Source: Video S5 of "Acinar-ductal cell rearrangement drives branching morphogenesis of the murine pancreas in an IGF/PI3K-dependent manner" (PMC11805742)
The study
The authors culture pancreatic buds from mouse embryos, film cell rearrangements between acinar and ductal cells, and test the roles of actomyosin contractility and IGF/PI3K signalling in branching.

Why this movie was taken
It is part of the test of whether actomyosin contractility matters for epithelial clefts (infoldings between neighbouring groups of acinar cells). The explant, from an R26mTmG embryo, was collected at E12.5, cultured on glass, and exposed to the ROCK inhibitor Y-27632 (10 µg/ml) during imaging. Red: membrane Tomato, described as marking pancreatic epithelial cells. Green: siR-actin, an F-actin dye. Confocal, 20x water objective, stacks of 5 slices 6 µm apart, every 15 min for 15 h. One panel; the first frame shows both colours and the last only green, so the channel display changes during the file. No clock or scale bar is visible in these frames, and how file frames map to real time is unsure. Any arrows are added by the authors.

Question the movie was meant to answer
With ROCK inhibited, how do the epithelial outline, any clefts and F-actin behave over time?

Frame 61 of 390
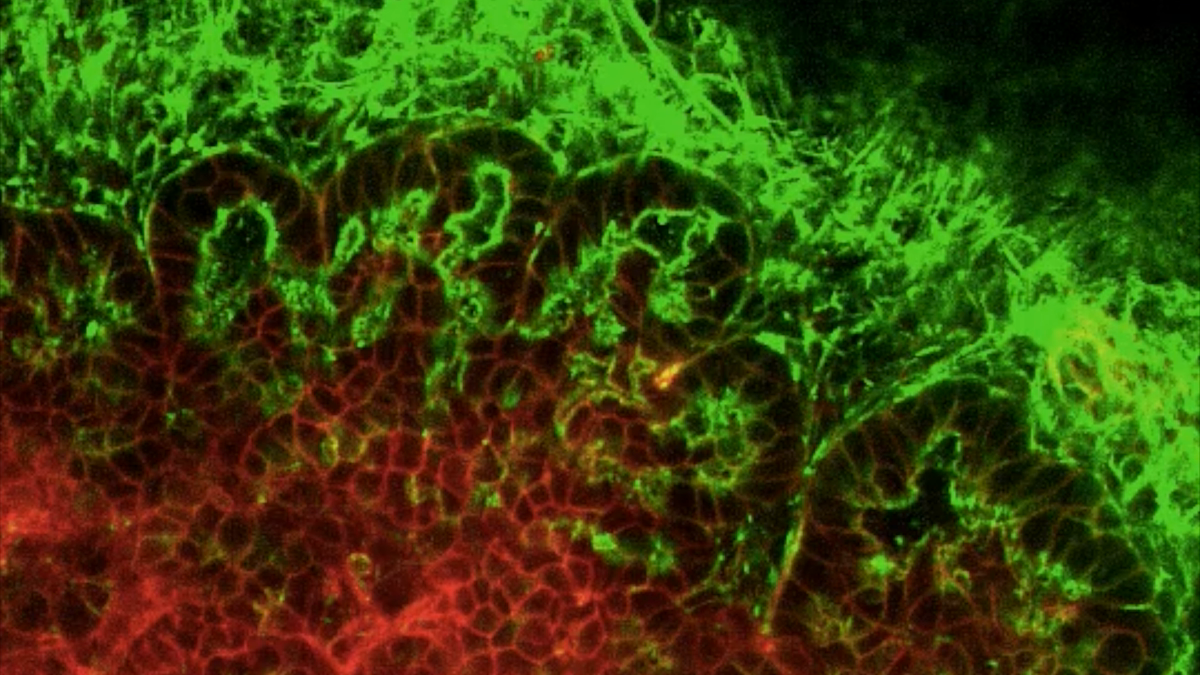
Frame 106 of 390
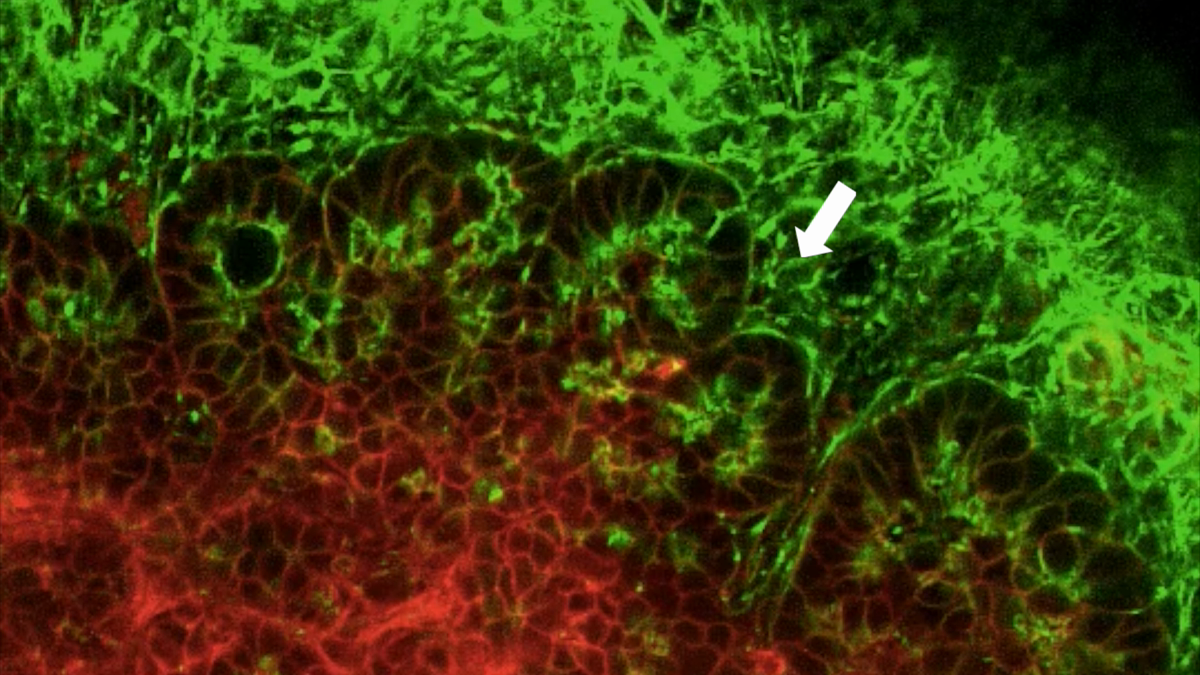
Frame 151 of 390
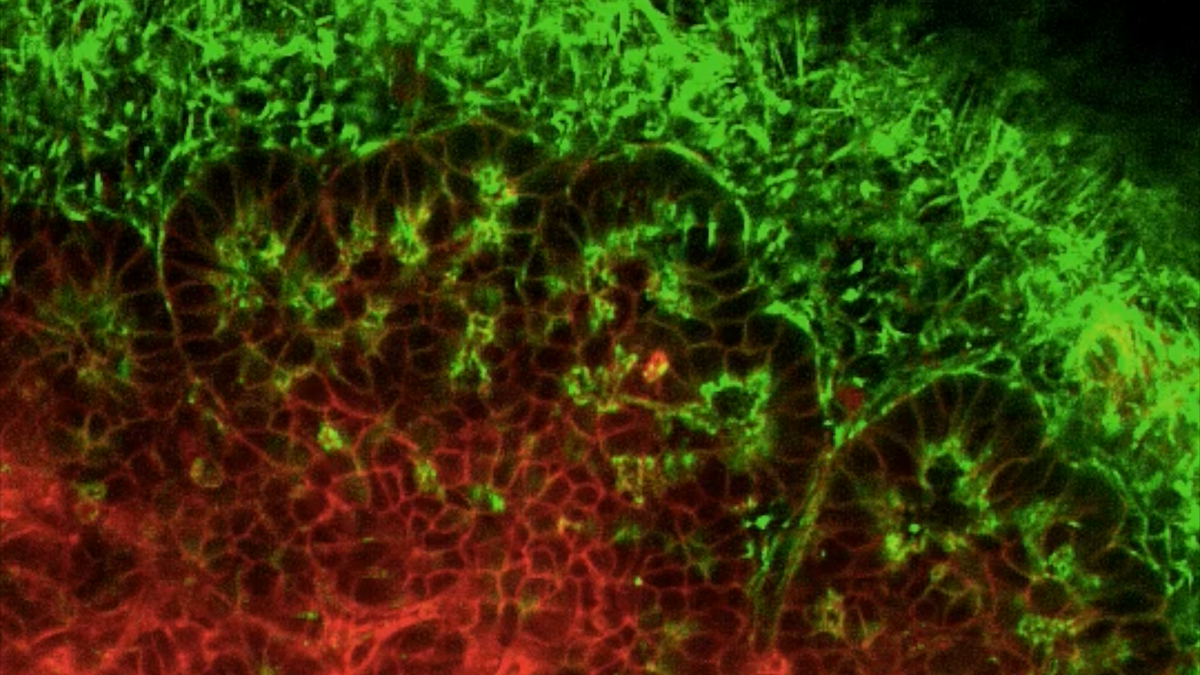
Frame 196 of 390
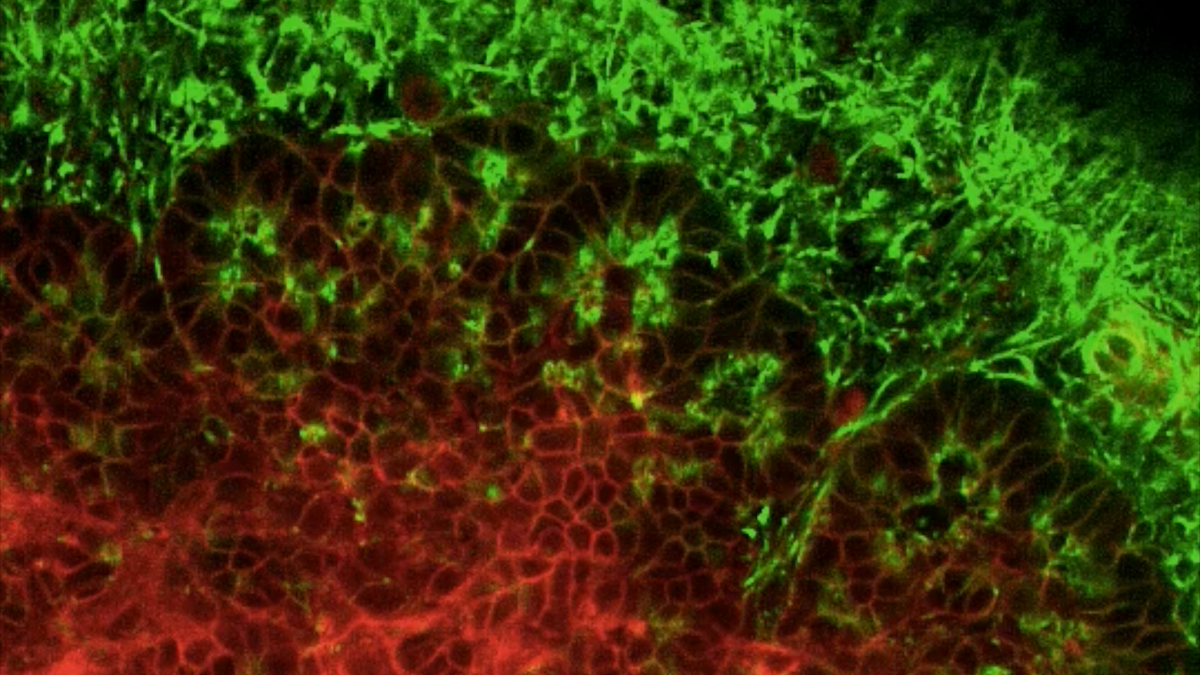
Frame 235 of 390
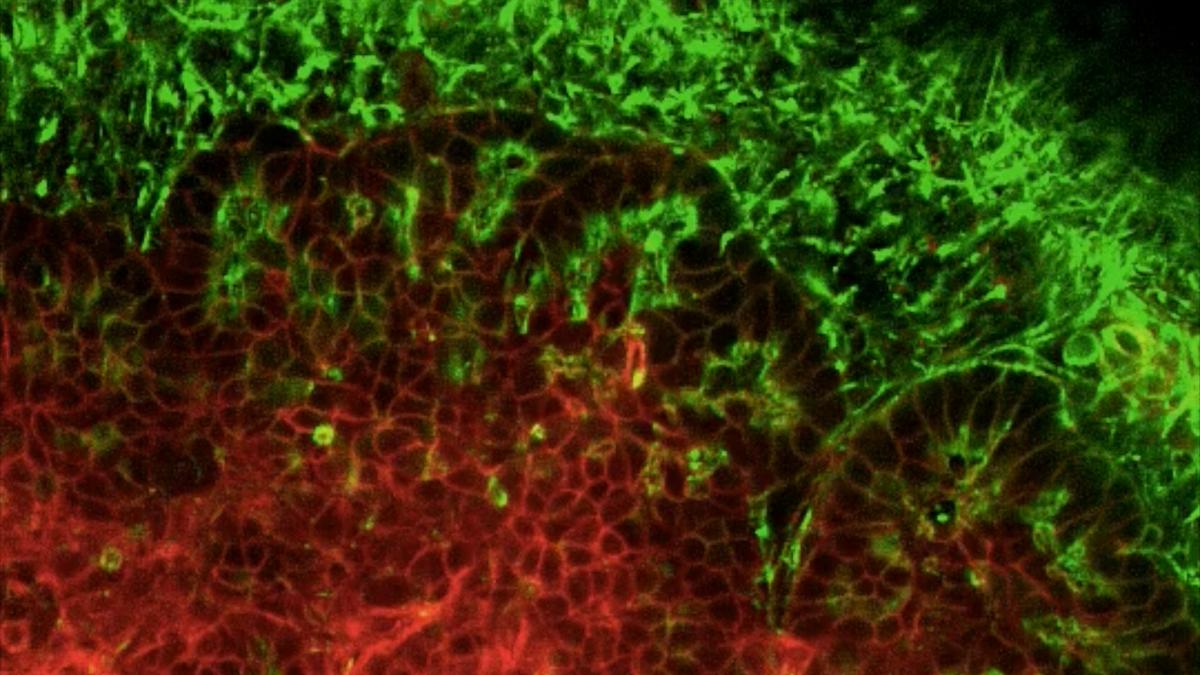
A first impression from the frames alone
The cleft comes apart from its inner end while its bright basal cell stays behind in the epithelium. Frames: a sharp line of Tomato and F-actin joins the surface notch to a teardrop-shaped bright cell (61-98). The line fades from the inner end by 106-117 and is gone by 145-151. The cell does not travel outward with the flattening notch: it stays at nearly the same depth, becomes compact (135-163) and is later seen as a narrow upright streak (191-235). Knowledge: ROCK promotes myosin II tension in many epithelia. Inference: a fold that simply slackened should carry its base outward as it shallowed, so the cleft may fail by losing a connection between anchor cell and surface, with neighbours sealing in behind. The cell could be a contractile ductal cell, but also a trapped mesenchymal, immune or dying cell.

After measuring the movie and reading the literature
Cleft lost while its bright base cell stays
In one of the two drug-treated pancreas clefts examined closely, the line joining a surface notch to a bright cell inside the tissue faded over about an hour and the notch moved outward without the cell; whether the line broke at the cell's end, or why, cannot be told from this movie.

The deciding test, whether the line broke or merely left the displayed plane, cannot be run: the file shows one plane and the stack is not available. The test of inner-first loss was run and mostly failed. With the bright cell's glow left out and end points jittered, the inner third is clearly weakest in both colours in one image, 106; red does not show it at 99, 114 or 121, though green leans that way. Clefts in S3 and S4 that look attached also give low inner values at times. I therefore drop the claim that the cleft comes apart from its inner end.

What remains is one cleft of one. Pancreatic clefts are thought to form when ductal cells reach out, hold the basement membrane and pull. Here, with ROCK blocked, a bright teardrop cell sits at the inner end of a line running from the surface notch. Over about an hour the line falls to the level of ordinary cell membranes, though with glow removed it was only barely above that level in the first image. The cell-to-notch distance grows from 68-82 to 115-144 px. The bright body stays near its place in all 24 images, moving slightly inward once local tissue shift is removed; its identity after about 181 is less sure. Cell outlines then lie where the line was.

The other movies do not repeat this. In untreated S3 and drug-treated S4 (one cleft each), the bright base cells look attached in the images displayed (16 and 25 respectively). S4's cleft ends shorter but lengthens first. An untreated labelled duct cell in S1 also withdraws a protrusion, so withdrawal is not particular to the drug.

I favour uncoupling of the base cell from the notch at about 0.40, with section change close behind at 0.35. Salivary explants under the same drug widen and thin, and such flattening could tilt this fold out of the plane. The outward movement of the notch is seen; ductal identity, loss of pulling and sealing by neighbours are untested.

The paper already shows this cleft's loss, with the cell visible before and after in Fig 2A, and says contraction must be maintained in ductal cells to stop acini merging. What is left as new is a measured detail: the notch leaves and the bright body stays. To settle it, follow ductal and laminin labels through the whole stack in several clefts, with and without drug.

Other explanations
1) Section change (about 0.35): the fold tilts or leaves the displayed plane, so the line fades without breaking. FOR: one displayed plane, stack steps 6 um; polygonal outlines replace columnar walls; other clefts and lumens change over the same hours; salivary explants under Y-27632 become wider and thinner (there 140 uM, 24 h), and such flattening would change the section. AGAINST: the bright body and nearby lumens stay in view; image-to-image red correlation is 0.79-0.88 without one jump, which does not exclude slow tilt; the visible notch moves outward.
2) Whole-fold slackening, with the cell staying or retracting on its own (about 0.20). FOR: no reliable inner-first order; a faint full line at 114; in S4 the cleft ends shorter with its cell attached. AGAINST: here the base is not carried outward.
3) The bright cell is immune, mesenchymal or dying and incidental (about 0.05). FOR: small (about 7 um from thresholded area), very bright, red round cells nearby in mesenchyme. AGAINST: bright red cells also lie at the cleft bases in S3 and S4; it touches lumen-side actin. Not excluded without a label.

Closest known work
PMC11805742 (source, opened; nearest): same cleft and same loss, with the base cell visible before and after in Fig 2A, and a ductal pull-and-maintain model. Left as new: the measurement that the notch leaves while the bright body stays, in one cleft.
PMC3836695 (opened, passages): salivary gland; Y-27632 reduces cleft depth, and in the model's classes failed clefts regress to the epithelial boundary. Same: contractility supports clefts. Differs: no single base cell being left behind in the passages read.
PMC3293912 (opened, passages): salivary gland with Y-27632; more small initiated clefts, wider and thinner explants. Same drug; fixed tissue, no cell followed. Its thinning supports the section rival.
PMC2801489: search result only, not opened.

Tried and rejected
1) Automatic notch from a mesenchymal actin mask: jumped to lumen actin at 61 and 99 and to another cleft at 226-234; hand placement used.
2) Fixed-line profile: suggested strong inner-first loss, but unregistered and caught glow from the cell.
3) Un-jittered thirds: my first report took these as a one-to-three-image inner lead; a check does not support that in red beyond frame 106.
4) Green pass matched to colour pass by correlation: failed (0.30-0.43), crop offset; visual check only.
5) S4 and S3 link values use hand-placed ends, no drift correction, 15 and 12 images. S4 cleft length is not steadily falling: 90 px at 124, up to 140 at 394, 60 at 574-604, 78 at 691. S3: 53 to 106 with dips.
6) Other S5 clefts: B keeps its line to about 129-144, C fades in patches.
7) Seven literature searches showed no pancreatic report of a base cell left behind; absence from these searches is weak evidence.

